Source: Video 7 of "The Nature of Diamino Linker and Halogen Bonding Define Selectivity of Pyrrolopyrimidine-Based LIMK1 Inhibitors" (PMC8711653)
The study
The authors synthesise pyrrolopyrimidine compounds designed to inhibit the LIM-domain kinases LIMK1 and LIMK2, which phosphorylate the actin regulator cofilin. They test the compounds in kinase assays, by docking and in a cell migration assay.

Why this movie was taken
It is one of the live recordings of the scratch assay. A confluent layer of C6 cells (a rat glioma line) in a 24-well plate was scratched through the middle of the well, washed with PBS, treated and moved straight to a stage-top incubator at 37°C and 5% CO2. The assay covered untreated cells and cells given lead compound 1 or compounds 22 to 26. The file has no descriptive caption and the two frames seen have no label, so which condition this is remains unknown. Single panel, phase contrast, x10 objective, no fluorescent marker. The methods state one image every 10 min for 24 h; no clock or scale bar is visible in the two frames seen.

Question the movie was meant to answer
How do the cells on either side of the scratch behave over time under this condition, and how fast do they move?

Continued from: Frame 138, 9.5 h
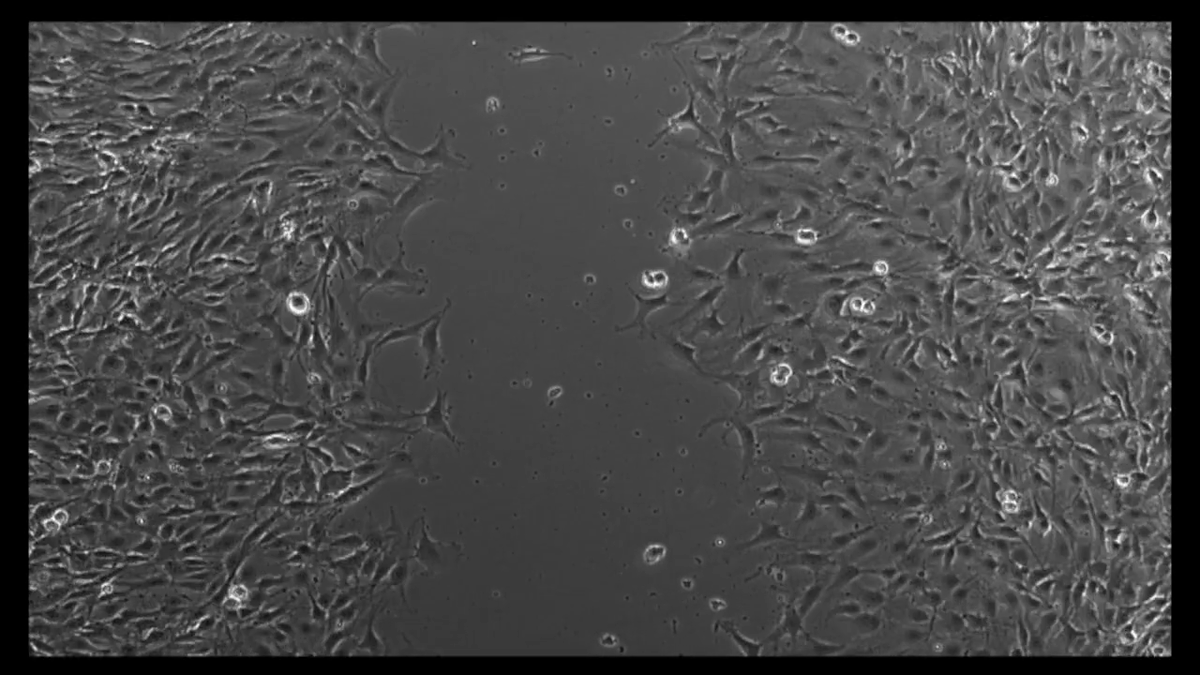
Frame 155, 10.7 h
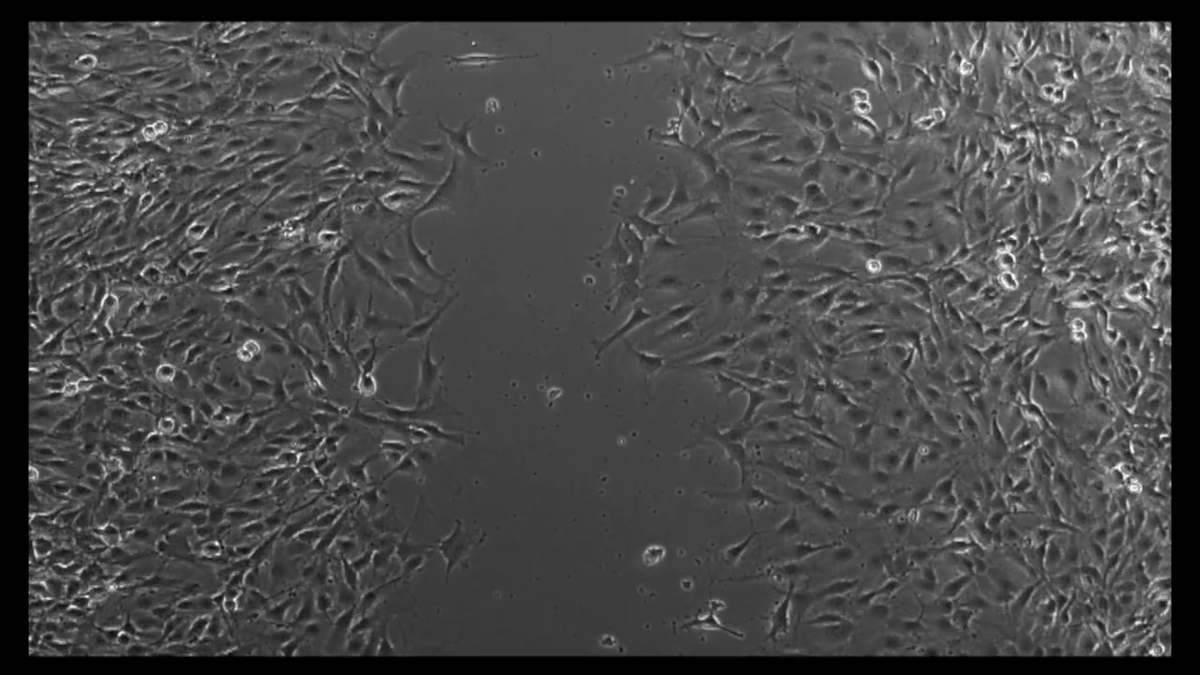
Both C6 sheets keep migrating and narrow the gap from about a quarter of the field to roughly a fifth, with front cells dividing along the way. In the sheet opposite the detached leaders, a spread cell at the very edge shortens by 9.7 h, is round at 9.9 h and paired by 10.1 h. By 10.7 h elongated cells, probably its daughters, point from there into the gap. The bright sphere behind this front was mitotic: it is paired by 9.7 h and stretched flat by about 10 h.

Across the gap, the two earlier front pairs flatten by 9.9 h, and cells from that area fan forward around a sparsely covered patch. They probably reassemble adhesions and protrusions soon after cytokinesis, so division delays the front only locally.

The solitary spindle lengthens and crawls about 5% of the field width toward the sheet opposite the leaders, roughly twice what either front gains, so free cells can outpace the sheets. Low on the leaders' side, an elongated cell compacts by 10.4 h, then extends branched processes on bare plastic, showing independent protrusion. LIMK status remains unknown.

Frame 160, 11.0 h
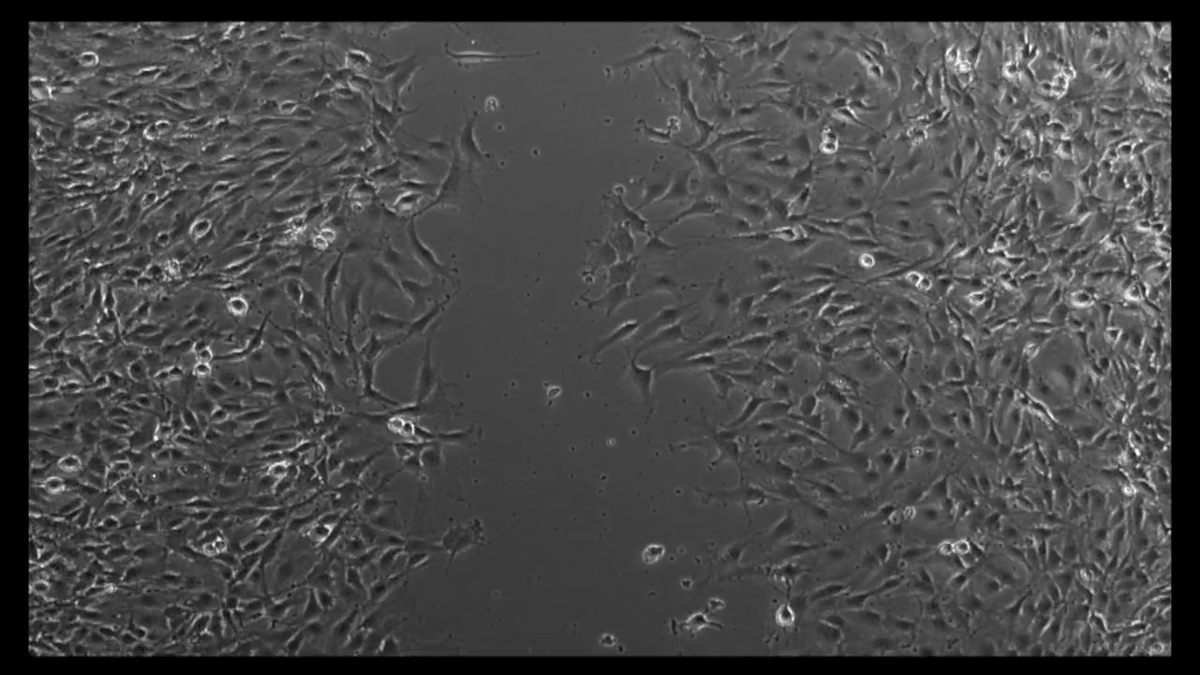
C6 cells at both fronts turn to division, and the gap stays at about a fifth of the field. In the sheet opposite the detached leaders, the teardrop-shaped cell beside a bare bay pairs by 10.8 h and is flat by 11.0 h, when elongated cells, probably its daughters, border the bay. Its neighbour, drawn out at 10.7 h, is boxy and bright-edged at 10.8 h and a bright pair at 11.0 h. Cells deeper in that sheet round up, pair and flatten alongside them, so the cortex and cytokinetic ring still remodel within tens of minutes, although repeated images make the timing coarse.

Low on the leaders' side, one cell just behind the front goes from round to paired, while a spindle shortens into a bright sphere, probably entering mitosis. The nearby branched solitary cell draws its processes in and gains no ground; it may be repolarising or preparing to round. The solitary spindle across the gap barely moves. LIMK status remains unknown.

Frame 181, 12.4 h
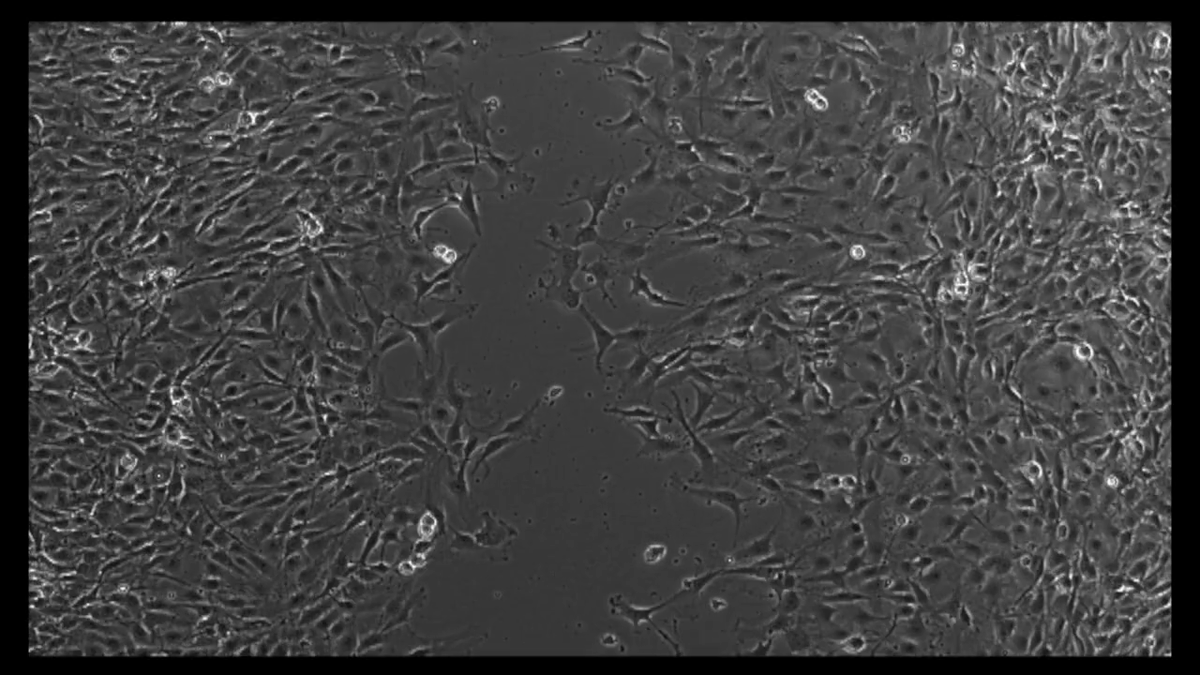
Both C6 sheets keep advancing, perhaps slightly faster than before, and narrow the gap from about a fifth of the field to roughly an eighth, with many cells dividing meanwhile. Midway along, where the leaders' side fans out and arches around a bare bay, only one or two cell lengths separate the fronts. Opposite, elongated cells push a new point into the lower gap. No cell visibly bridges the sheets.

Opposite the leaders, three neighbouring front cells divide in sequence: the first rounds by about 11.7 h and pairs by 12.0 h, and the next two pair by 12.2 and 12.4 h. On the leaders' side, many cells round by 12.0 h; one front cell pairs by 12.2 h and has probably flattened into adjacent spindles by 12.4 h. The persistent single round cell remains unchanged.

The solitary spindle shortens by 11.5 h and reverses direction, then re-extends and crawls about 9% of the field width toward the leaders' sheet without pairing. That suggests retraction and repolarisation rather than division. The low branched cell regrows processes and creeps into the gap, favouring repolarisation over mitosis. LIMK status remains unknown.

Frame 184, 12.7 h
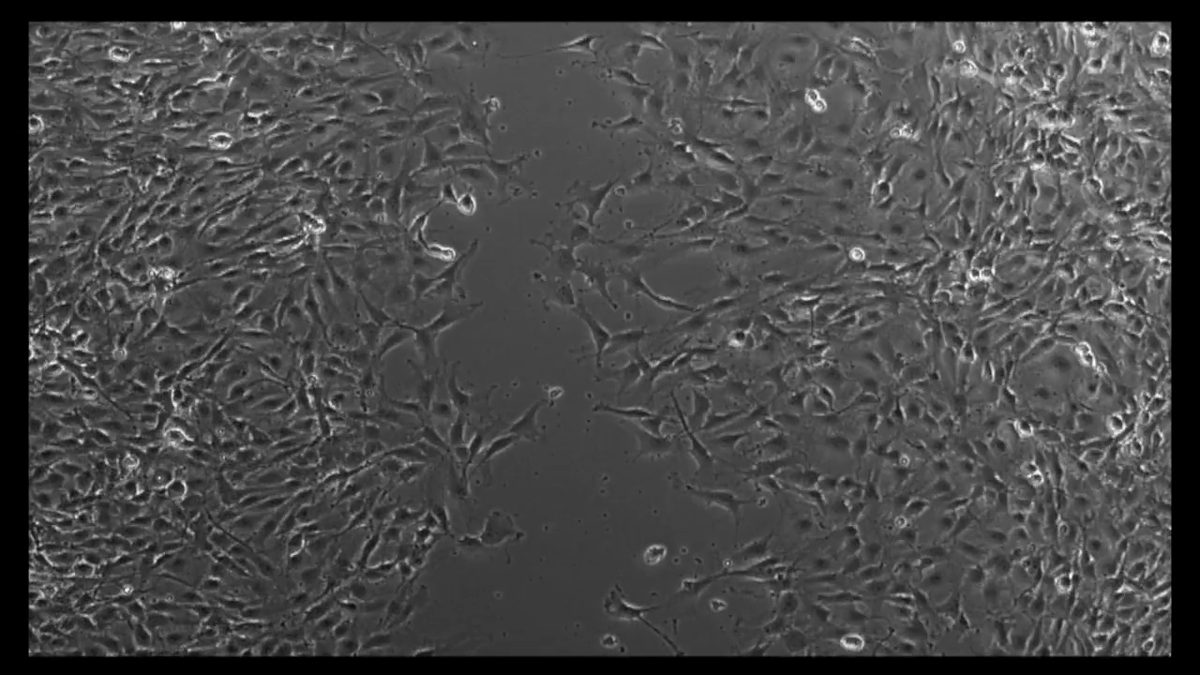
C6 cells use this interval mainly to finish divisions and start new ones, while both fronts gain almost no ground and the gap stays at about an eighth of the field. Opposite the detached leaders, the front pair beside the bare bay loses its round outlines and draws out into a curved, elongated shape, while the stacked round cells lower down flatten. Daughters there are probably rebuilding adhesions. A stretched front cell above that bay contracts into a compact, phase-bright body; it may be entering mitosis, although a release of tension after lost adhesion is equally possible.

In the leaders' sheet, a sphere beside a very broad, flat cell becomes a pair, and several nearby cells newly round. The persistent single round cell remains unchanged.

At the leaders' front, one spindle extends a thin process toward the opposite sheet without clear contact, and the low branched cell gathers into a fan with a long tail, probably repolarising. These changes all fall within one 10-min step between images, so daughters lose their round shape within about 10 min of being seen as a pair. LIMK status remains unknown.

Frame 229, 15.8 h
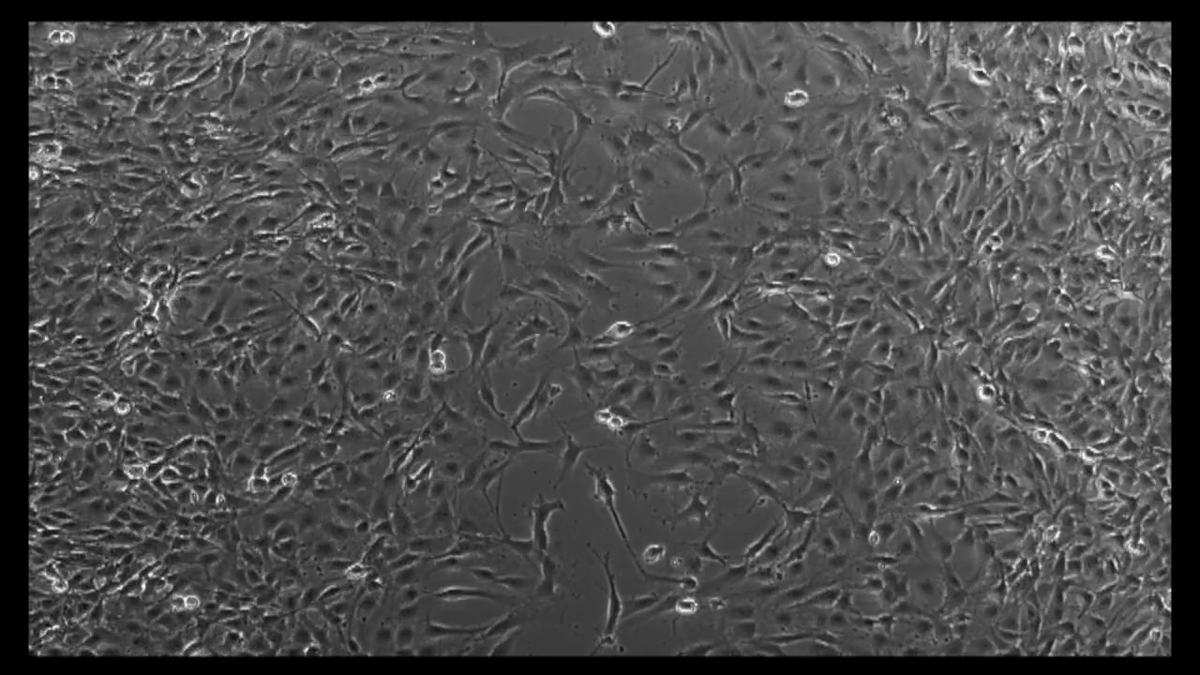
The two C6 sheets meet, so the scratch is no longer a continuous strip. The gap holds at about an eighth of the field until about 13.3 h, with the fronts a cell length apart midway; cells then touch or overlap there by about 13.7–14.2 h, dividing the gap into arch-bounded bare patches. By 15.8 h the upper and middle patches are mostly filled, leaving the main opening low in the field. Actin-driven spreading, with myosin tension along the curved cells, probably closes each patch. The new bridge is sparser than the sheets behind, so cells fill it by migrating and stretching, not by division alone.

Cells that have met do not obviously pile up, which may reflect contact inhibition of locomotion. In the lower opening, long spindles lie along the gap, perhaps repolarising between neighbours.

Division continues: the contracted front cell above the bare bay becomes a sphere by 12.8 h and a pair by 13.0 h, so it was entering mitosis. The persistent single round cell drifts gapward with its neighbours, suggesting it is attached to the moving sheet. LIMK status remains unknown.

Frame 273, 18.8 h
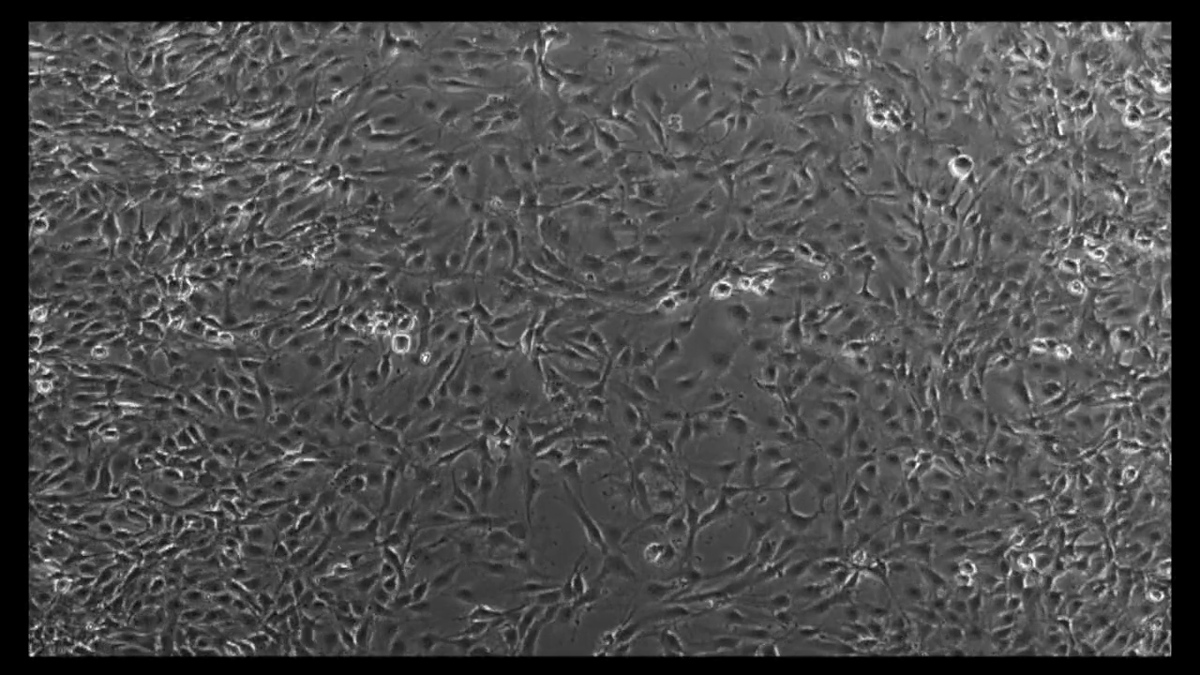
The C6 sheets consolidate their bridge and break the lower opening into small patches, so most of the scratch is now covered. Long spindles from both sides span that opening from about 16.8 h, and by 18.8 h cells cross its lower end too. Patches persist where cells stretch around them, so closure is probably now limited by local spreading and myosin tension rather than by the advance of whole fronts.

Division also thickens the bridge. Beside the lower opening, a cell is round at 17.8 h, paired at 18.3 h and flattened by 18.8 h; farther up, another pair respreads by 18.3 h. Bridge cells are now closer together and less aligned across the gap, probably because contacts on all sides leave no shared direction.

Clumps of phase-bright cells form within both sheets and last two hours or more, far longer than one division, so local crowding or piling is likelier than clustered mitosis and argues against strict contact inhibition. In the leaders' sheet, the persistent round cell dims, loses its sphere at about 17.5 h and is gone by 17.7 h, through respreading, late division or death. The inert round body in the lower opening has sat there since 0 h, so it is probably a scratch remnant. LIMK status remains unknown.

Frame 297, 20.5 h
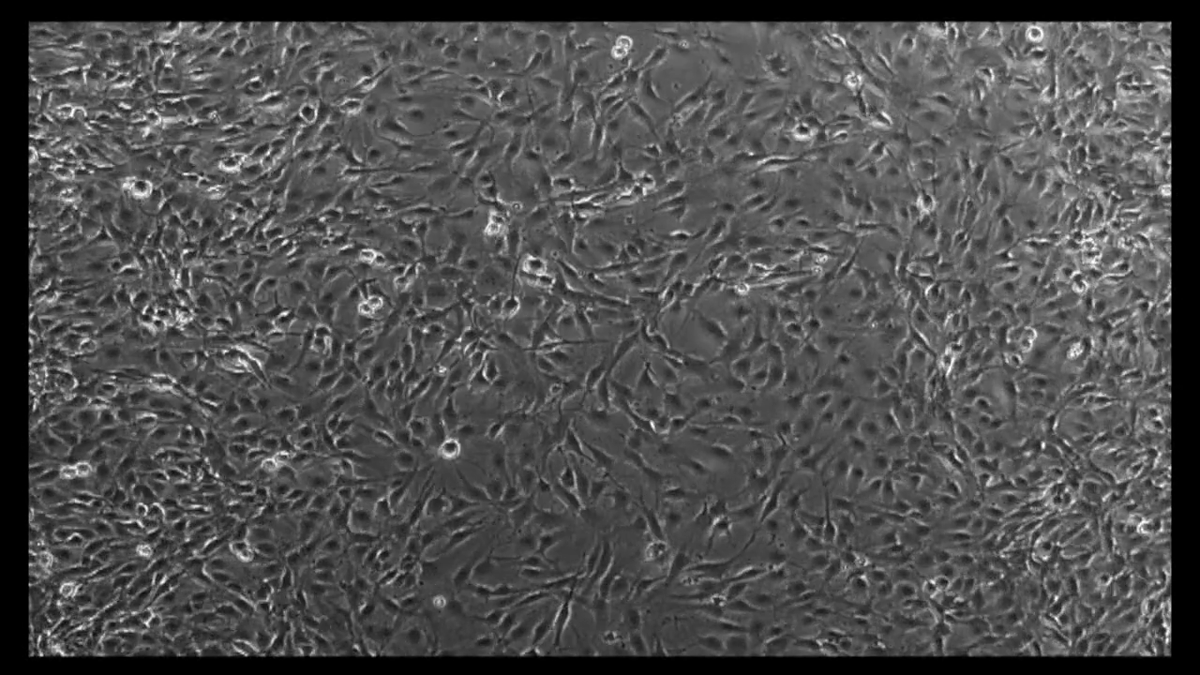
The C6 cells have nearly closed the lower opening, leaving only small bare slits between stretched cells, and the bare patch just above it has filled too. Spindles from both sides now interlace there. Without a free edge to share, cells probably close these spaces by individual protrusion and spreading rather than as a moving front.

Division adds cells within the bridge. Beside the lower opening, one cell is round at 19.3 h, paired at 19.5 h and flat by 19.8 h; a second, in the opening itself, pairs at 19.6 h and respreads by 19.9 h. Farther up, another rounds by 20.2 h and pairs by 20.5 h. The earlier phase-bright clumps loosen only between about 19.2 and 20 h, after roughly three hours, so they were probably temporarily crowded or overlapping cells rather than clustered mitoses.

Deep in one sheet, elongated cells gather into a curved, phase-bright bundle, probably crowding and perhaps overlapping. The inert round body in the lower opening stays put as cells close in around it. LIMK status remains unknown.

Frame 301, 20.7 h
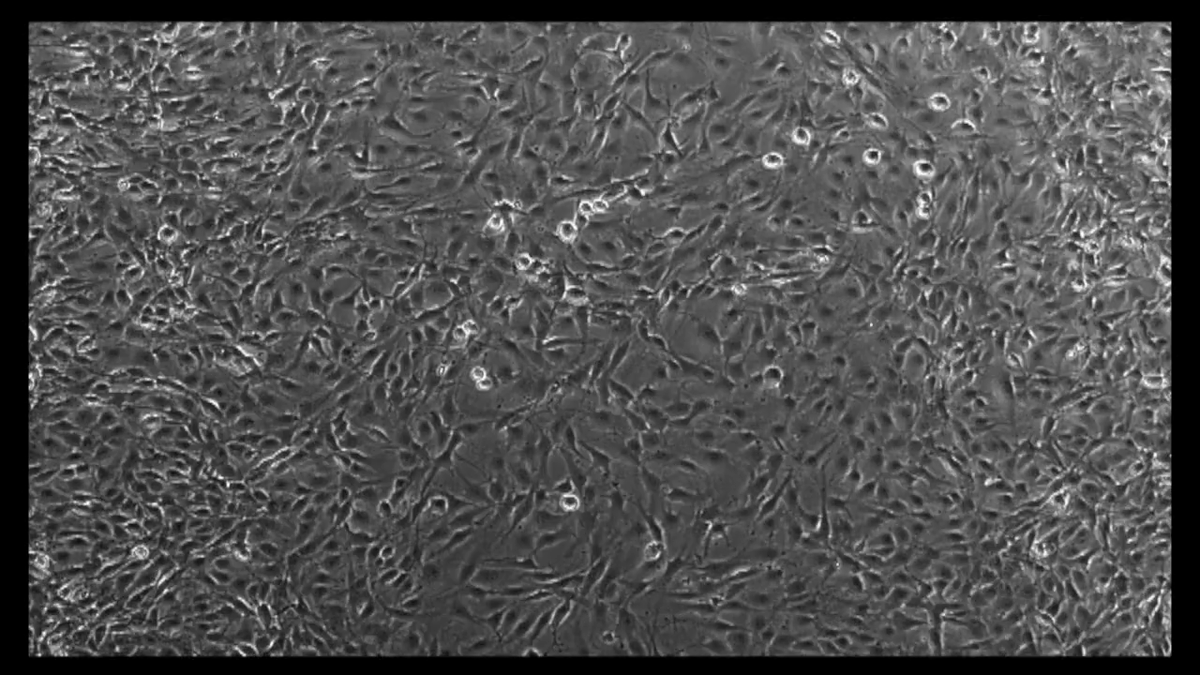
The C6 cells now divide more than they migrate, while the last small bare slits low in the bridge barely change. Near the upper part of the former scratch, beside one dense sheet, a loose group of cells rounds up almost together. At 20.6 h only a few are round and others still elongated, but by 20.7 h about seven are phase-bright spheres or ovals and one has paired. This is probably mitotic entry, perhaps because cells with fresh room re-entered the cycle at similar times, though chance clustering is possible.

Across the bridge, one cell rounds at 20.6 h and pairs by 20.7 h, and another pairs within a chain of round bodies. In the lower opening, a tapered cell retracts into a sphere. The bright sphere above it flattens by 20.6 h, and older pairs and a clump deeper in the sheets disperse, showing renewed adhesion. One small round body that had been drifting over the bridge vanishes; it was probably loose and was carried off. LIMK status remains unknown.

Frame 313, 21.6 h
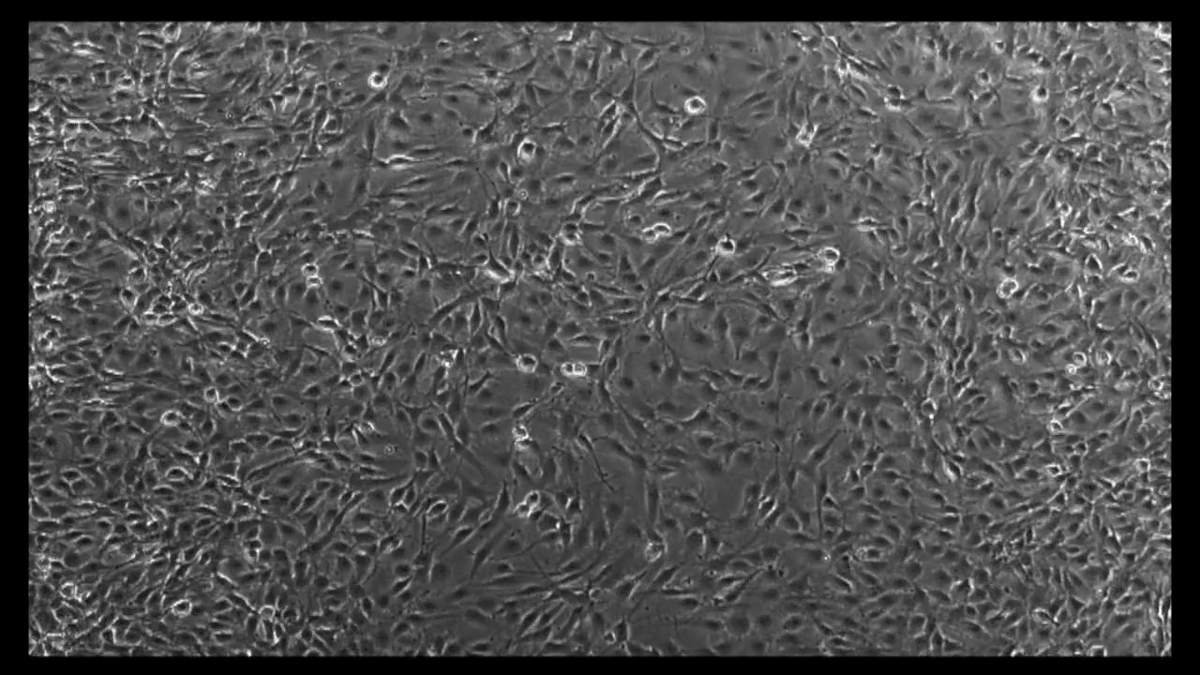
The loose group of C6 cells that rounded together was entering mitosis, as suspected. Several have paired by 21.0 h and most have flattened by 21.2 h; one lags, staying round until 21.3 h, about an hour in all, and pairing at 21.4 h. Their mitoses were therefore clustered but not tightly synchronised.

Division continues across the bridge. In the lower opening, the sphere pairs by 21.0 h and loses its bright edges by 21.2 h, and a close neighbour pairs at 21.4 h. Higher up, a cell is round at 21.3 h and paired at 21.4 h, with another newly rounded beside it at 21.6 h. Cytokinesis and readhesion probably still take only tens of minutes, so the cortex and adhesions recover quickly even this late.

The last thinly covered spaces low in the bridge change little, since new daughters respread mostly in place and neighbours shift only locally. The inert round body there still does not move as cells grow around it. LIMK status remains unknown.

